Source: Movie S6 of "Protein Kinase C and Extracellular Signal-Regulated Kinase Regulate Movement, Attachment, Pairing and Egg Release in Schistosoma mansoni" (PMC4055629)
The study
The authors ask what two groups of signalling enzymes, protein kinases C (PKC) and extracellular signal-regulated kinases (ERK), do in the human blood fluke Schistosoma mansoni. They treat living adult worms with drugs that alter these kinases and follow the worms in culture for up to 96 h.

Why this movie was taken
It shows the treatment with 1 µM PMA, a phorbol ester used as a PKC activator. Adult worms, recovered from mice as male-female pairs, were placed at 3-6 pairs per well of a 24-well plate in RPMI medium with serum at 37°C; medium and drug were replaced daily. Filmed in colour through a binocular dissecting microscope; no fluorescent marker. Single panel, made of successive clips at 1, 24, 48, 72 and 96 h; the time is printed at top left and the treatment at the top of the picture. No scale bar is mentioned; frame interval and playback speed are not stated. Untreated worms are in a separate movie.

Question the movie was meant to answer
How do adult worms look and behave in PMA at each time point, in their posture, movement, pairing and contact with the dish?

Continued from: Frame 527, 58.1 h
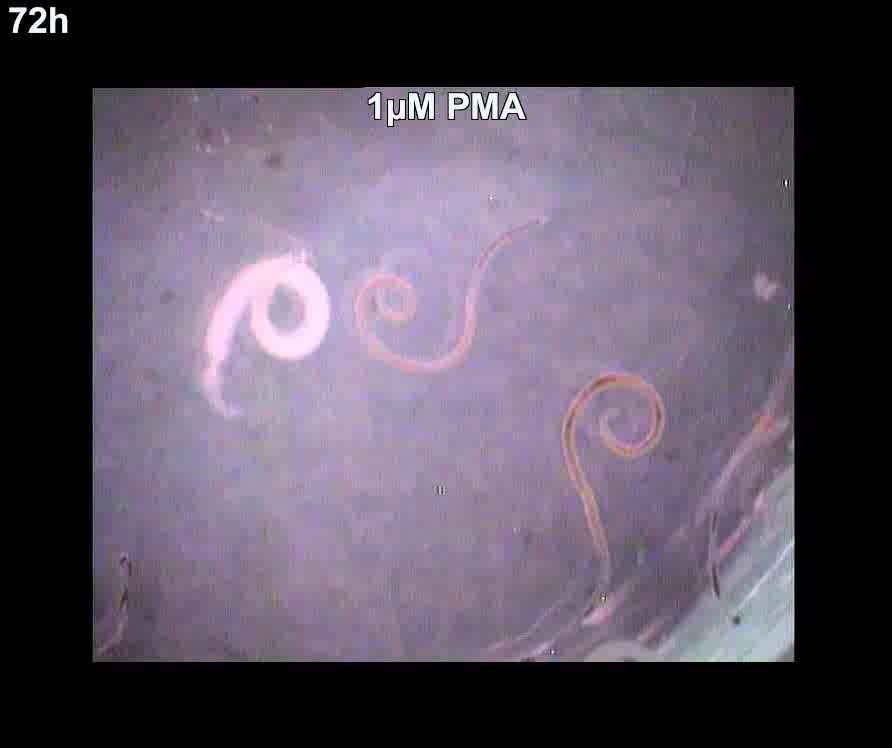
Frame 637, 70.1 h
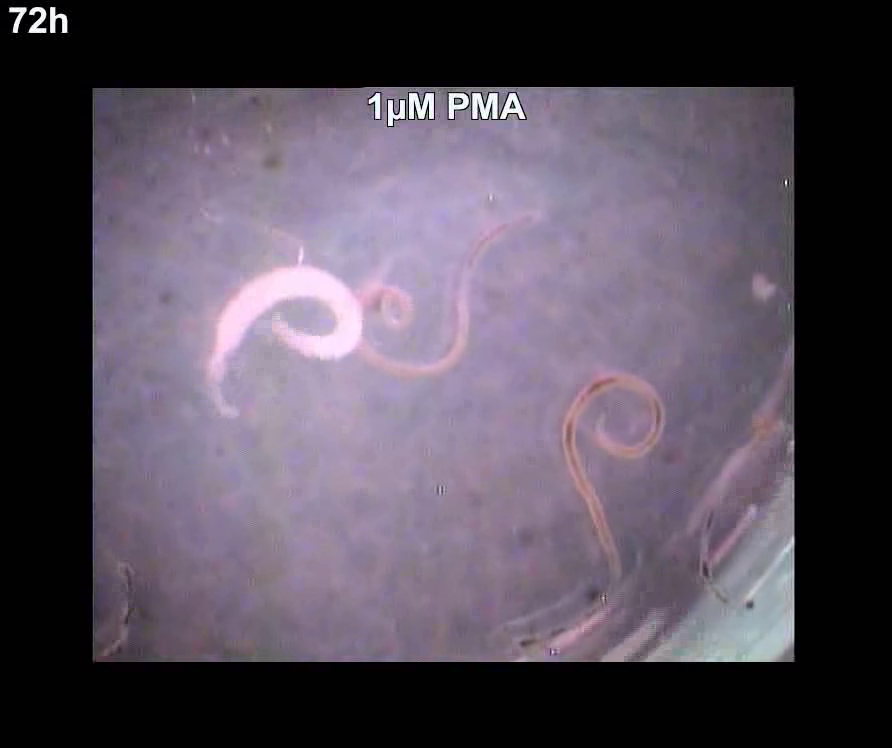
The male can still release his coil at 72 h in PMA, so his muscles are not locked in contracture. His closed ring first narrows and widens slightly, then tightens again before opening quickly into a broad hook with the hind tip exposed, and he holds that new shape. Longitudinal muscle on the inner side of the bend probably relaxes while the opposite side shortens, but enough one-sided tone remains to keep him curved. This weakens the idea that treated males progress to a fixed C-shape.

His thin, probable front end flexes only at its tip and stays nearly in place throughout. That could be weak sucker attachment or simply that the force acts farther back.

Opening brings him against the nearest female's coil, but he does not wrap her, so this looks like accidental contact rather than pairing. She swings her pale tip out of her coil before he reaches her, and her long hind part barely shifts. The other female hardly changes, a held spiral consistent with raised tone or rest. The slender pigmented worm at the well wall, by contrast, bends from nearly straight into a hook, so not all slender worms hold still.

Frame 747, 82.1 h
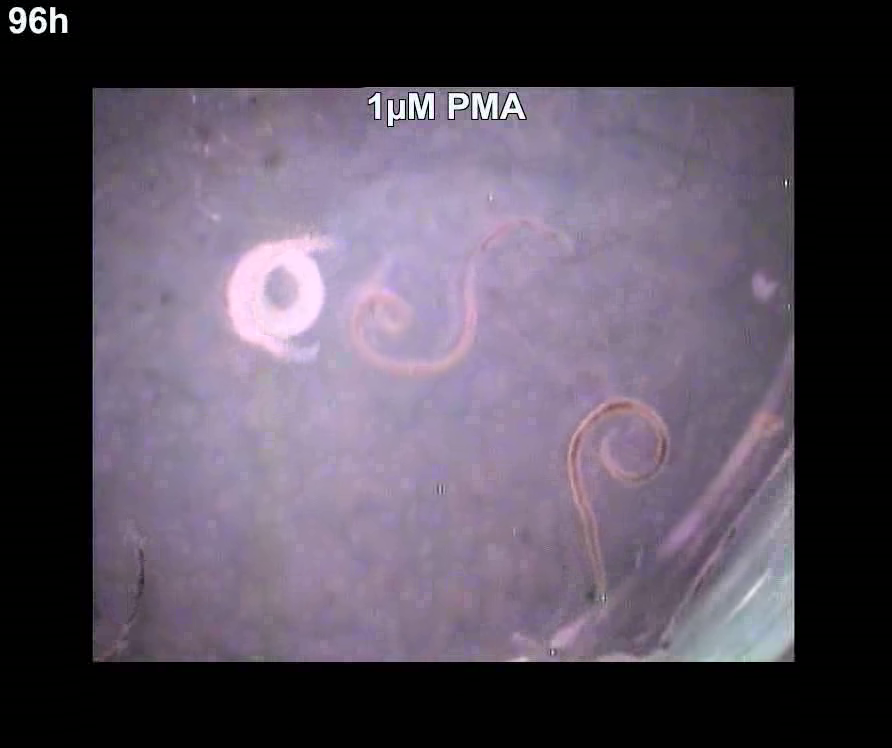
The male recoils, so the opening he held was temporary: one-sided longitudinal muscle contraction probably returns him to a tight curl. His hind part closes into a narrow loop and its tip crosses over his back; the loop then widens before he winds into a compact ring. His thin, probable front end stretches out, bends and is finally drawn in beside the ring. That free sweep weakens the earlier suggestion of weak sucker attachment there. As he tightens he parts from the nearest female's coil, supporting accidental contact rather than pairing.

She loosens her coil slowly, while her far, pigmented end arches over. The other female keeps her hook and mostly shifts as a whole, perhaps with moving medium. The slender worm at the well wall whips out of its hook and then lies along the wall, fast enough for interlacing to split its outline, so rapid neuromuscular control persists beside the spiralled worms.

The clock changes to 96 h in the middle of this behaviour, at a small cut: the male and the females jump by a fraction of a body width, but the dish, its debris and every posture otherwise match. A day's interval with replaced medium would hardly leave this, so the 72 h and 96 h clips are most likely parts of one recording, and behaviour at 96 h is not securely shown as separate from 72 h.

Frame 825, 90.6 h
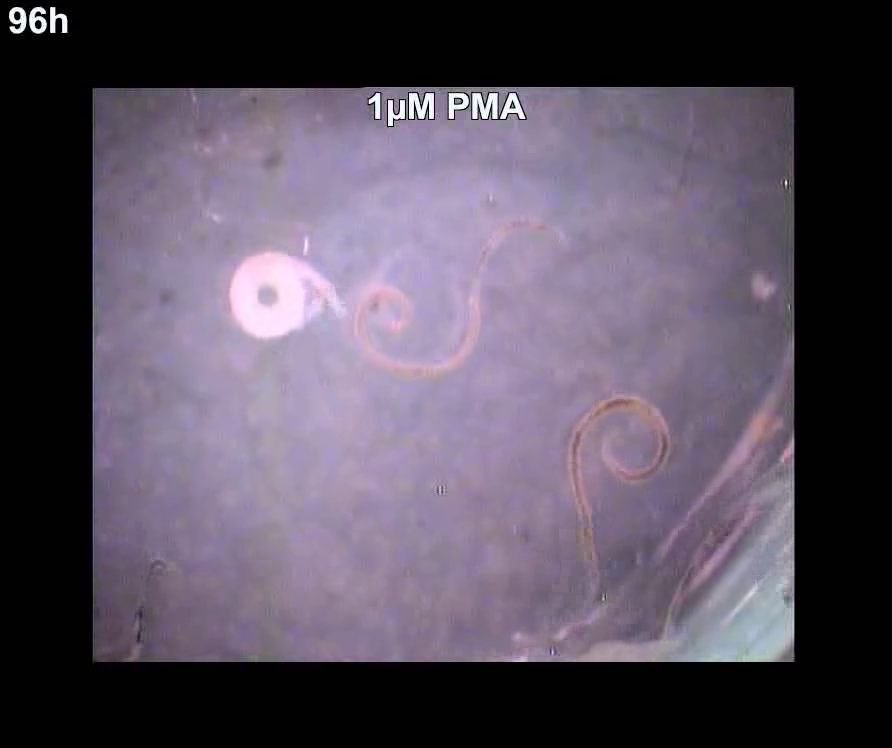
The male tightens his coil early, then holds it while both tapered ends keep moving, so sustained and quick contractions coexist in one animal. His open ring closes down to a small central gap and stays that way. Meanwhile the longer end repeatedly curls down toward the shorter one, re-extends, touches or overlaps it, and swings out again with interlacing that marks fast motion. One-sided longitudinal muscle tone probably holds the coil, while motor nerves still drive the tips; whether the tone reflects overactive or depleted PKC is not reported here. Neither end visibly anchors to the dish, and the loose sweep near the female's coil does not lead to clasping.

Both spiralled females keep their coils almost unchanged, which fits steady tone or rest; the intact curves argue against limpness but do not prove contracture.

The same field runs on under the 96 h label, with the dish in exactly the position it had at 72 h. This is most likely a later part of one recording, so progression from 72 to 96 h cannot be judged.

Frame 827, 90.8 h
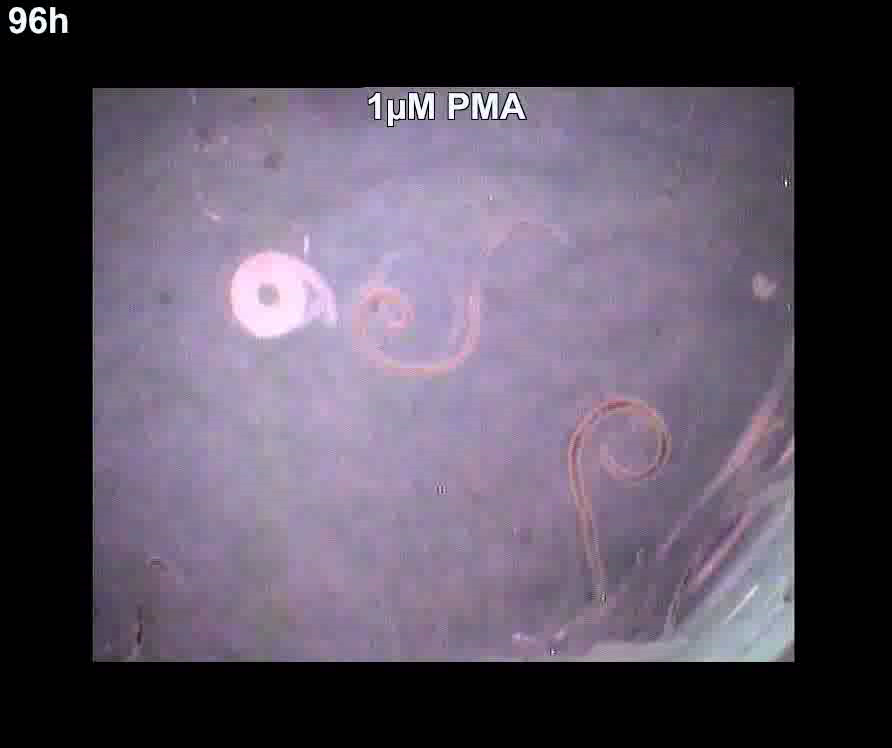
The worms essentially hold their posture over this brief stretch. The male keeps his compact ring with the same small central gap, while his thin free end, blurred by fast movement a moment ago, now lies more smoothly curved down against the other tip. At most this is the end of one more flick, and it fits the earlier picture of steady one-sided longitudinal muscle tone in the coil with brief, separately driven contractions at the tips. He still neither clasps the nearest female nor visibly anchors to the dish.

Both females keep their spirals and extended ends in place. The nearest female's far end looks fainter and its gut pigment less distinct, but the whole picture has lost fine detail through compression, so this is not evidence of gut emptying or tissue damage. So short a hold cannot separate sustained tone from rest, and it adds nothing about change between 72 and 96 h.

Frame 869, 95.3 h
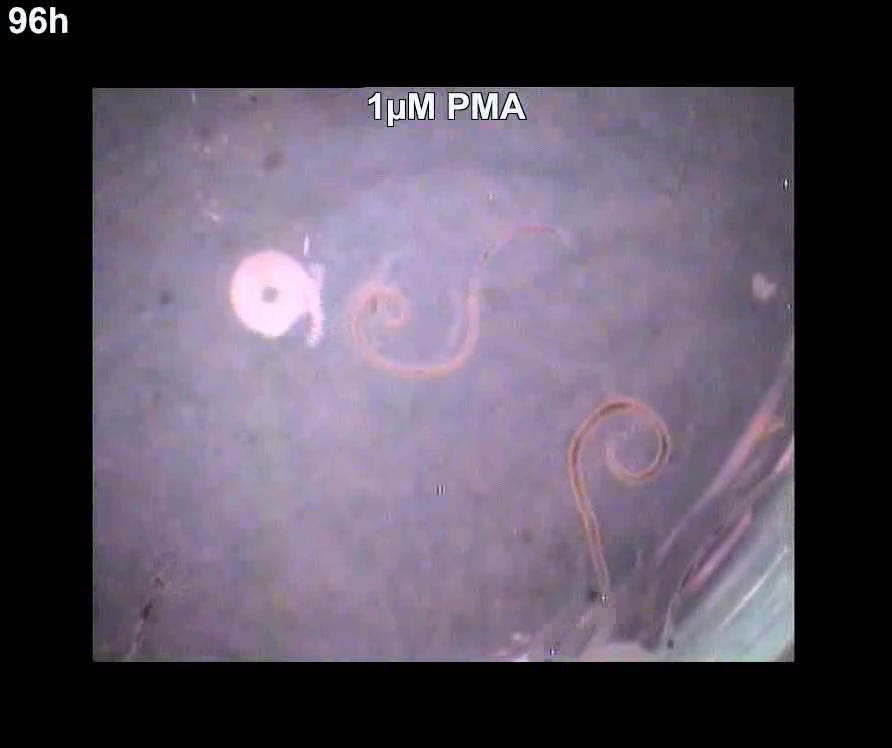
The male's coil stays locked in a compact ring while his two tapered ends keep working, so steady one-sided longitudinal muscle tone and quick, nerve-driven contractions still coexist in one animal. The longer tip draws in to a short, blunt stub beside the ring, reaches out again toward the nearest female's coil, then swings back down alongside his own body, crossing the shorter end, which now points the opposite way. Interlaced edges mark these flicks as fast. The tip approaches the female, but he neither uncoils nor folds around her, and neither end visibly anchors.

Both spiralled females hold their coils, and only the nearest one's thin far end settles slightly lower. Her broken line of gut pigment is distinct again, confirming that its earlier fading was an image effect and not gut emptying.

These worms, labelled 96 h, remain alive, unpaired and coiled, without general paralysis. The untreated male labelled 96 h lies in an open, slowly flexing curve with a slender, pigmented end, probably a female's, still projecting beside his front, so the tight ring and the separation go with PMA. That supports a drug effect without saying whether PKC was activated or, after days of PMA, lost.

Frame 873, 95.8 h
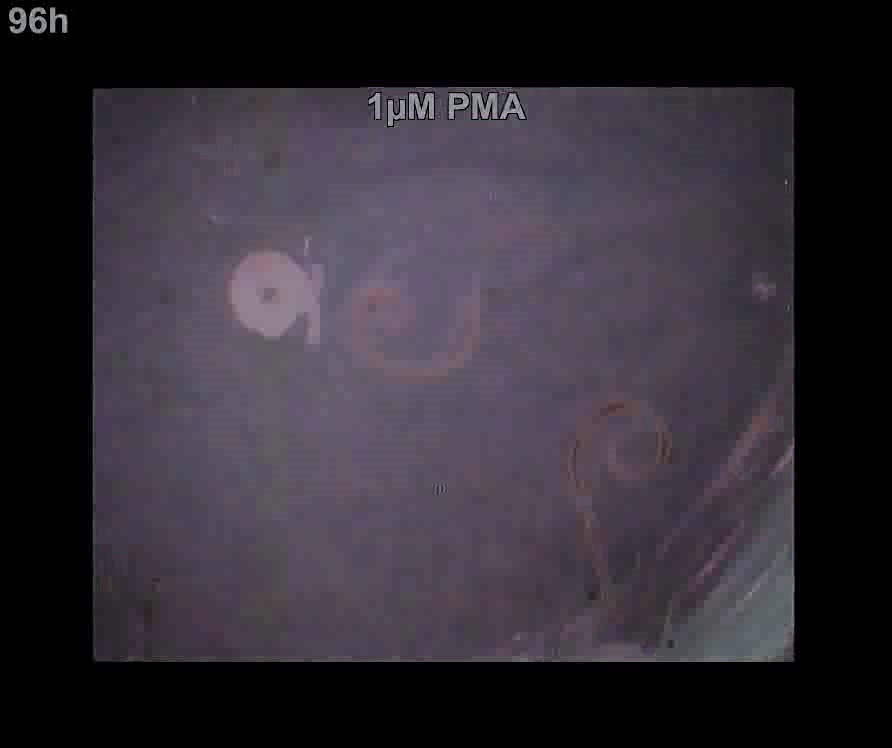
The worms do not visibly change posture before the clip ends. The male keeps his compact ring, with his longer tip lying down beside it as the last flick dies away, and both spiralled females keep their coils. The whole picture and its labels dim together in a closing fade, so the females' vanishing outlines and gut pigment are not signs of tissue loss or death.

The movie therefore closes on worms labelled 96 h that are alive, apart and coiled, with the male's tips mobile until moments before. Across the clips, coiled or curved males with no clear sucker hold recur from 24 h on, whereas untreated couples stay joined and loosely curved, so coiling and separation go with PMA. The uncoiling male and the thrashing female rule out general paralysis or fixed contracture. Raised, one-sided muscle tone remains the simplest reading, but prolonged PMA also down-regulates PKC in schistosomes (PMC5071895), so the tone need not mean an active kinase. The shared field leaves any 72 to 96 h progression unresolved.

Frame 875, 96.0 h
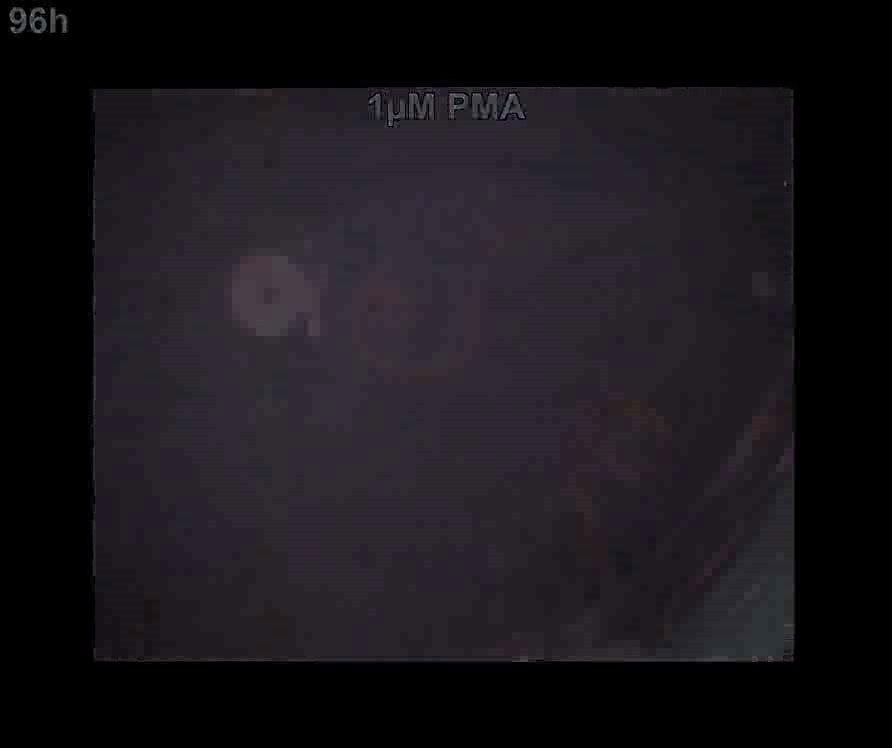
The worms do not visibly change before the picture goes dark: the male still holds his compact ring with its small central gap and a tip lying beside it, and both females' spirals remain in place as far as they can be made out. The apparent shortening of his tip and the loss of the females' outlines come with the closing fade and its coarse compression, so they say nothing about contraction, gut contents or death.

This last moment is too brief to separate sustained longitudinal muscle tone from rest, and it leaves the overall reading unchanged. The worms labelled 96 h end coiled and apart, with the male's tips active shortly before, so nerve and muscle were still working. PMA disturbs their posture and pairing relative to untreated worms; whether through too much PKC activity or its later loss remains open.

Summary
Adult schistosomes move and couple using layered body-wall muscle, suckers and, in the male, a canal that holds the female. PMA switches PKC on in this machinery at first, but in schistosomes prolonged (overnight) exposure down-regulates it (PMC5071895). At 1 h, a probable male lay extended against a probable female, at most partly clasped; his free end shortened reversibly and a curled worm flexed its tip. In the 24 h clip, the males were coiled and repeatedly tightened, folded or loosened, a third curled male appeared briefly at the edge, and most slender worms lay free. At 48 h, two separated males held nearly fixed C-shapes while a female thrashed, unrolled and lengthened. At 72 h, a male opened his coil, then wound up again as two females stayed largely spiralled and another slender worm at the wall bent and whipped straight. Under the 96 h label, in the same field, he kept a compact ring while his tips flicked. One-sided longitudinal muscle tone probably produced the coils; nerve and muscle still worked, so the worms were not generally paralysed.

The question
The movie largely answers this. Posture is clear: worms are extended or loosely curved at 1 h (frame 1.0 h), males are coiled at 24 h (20.0 h), C-shaped at 48 h (57.9 h), and a male is tightly coiled under the 96 h label (90.6 h). Movement persists as bending, coiling and tip flicks, with little sustained travel. No secure pairing is seen from 24 h on, but one possible held female at 24 h is unresolved and separation itself was never filmed. Males show no clear sucker hold on the dish, though suckers are not resolved. In the untreated movie, couples look joined throughout and worms stay long and loosely curved, though one couple can curl into a single open ring. Separation, tight coils and stiff C-shapes therefore go with PMA. Fields change between clips, and the 72 and 96 h footage is probably one recording with a small cut at the label change, so 96 h has no independent view.

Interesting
First, strong coiling and separation appear only in the clips from 24 h on, when PMA may already have depleted PKC, and worms given the PKC inhibitor GF109203X in a companion movie also coil and separate. The late phenotype may therefore be a loss of PKC rather than its activation. Confidence is moderate: timing and likeness fit, but kinase activity is not shown. Measuring total and active PKC at each time, and filming closely between 1 and 24 h, would test it.

Second, the male labelled 96 h holds a tight ring while his tapered ends flick quickly. Trunk and tip muscles may differ in nerve supply or PKC response. I am confident of the pattern but not of the cause. Regional tension recordings and active-PKC staining could test it.

Third, at 48 h the males are nearly still while the females thrash, and one male shifts as a female's tip brushes him, without clasping her. Males may be more sensitive to the drug, or lone females may simply be more active. Confidence is low, with two of each sex. Tracking separately cultured males and females across PMA doses, with solvent controls, would separate these.

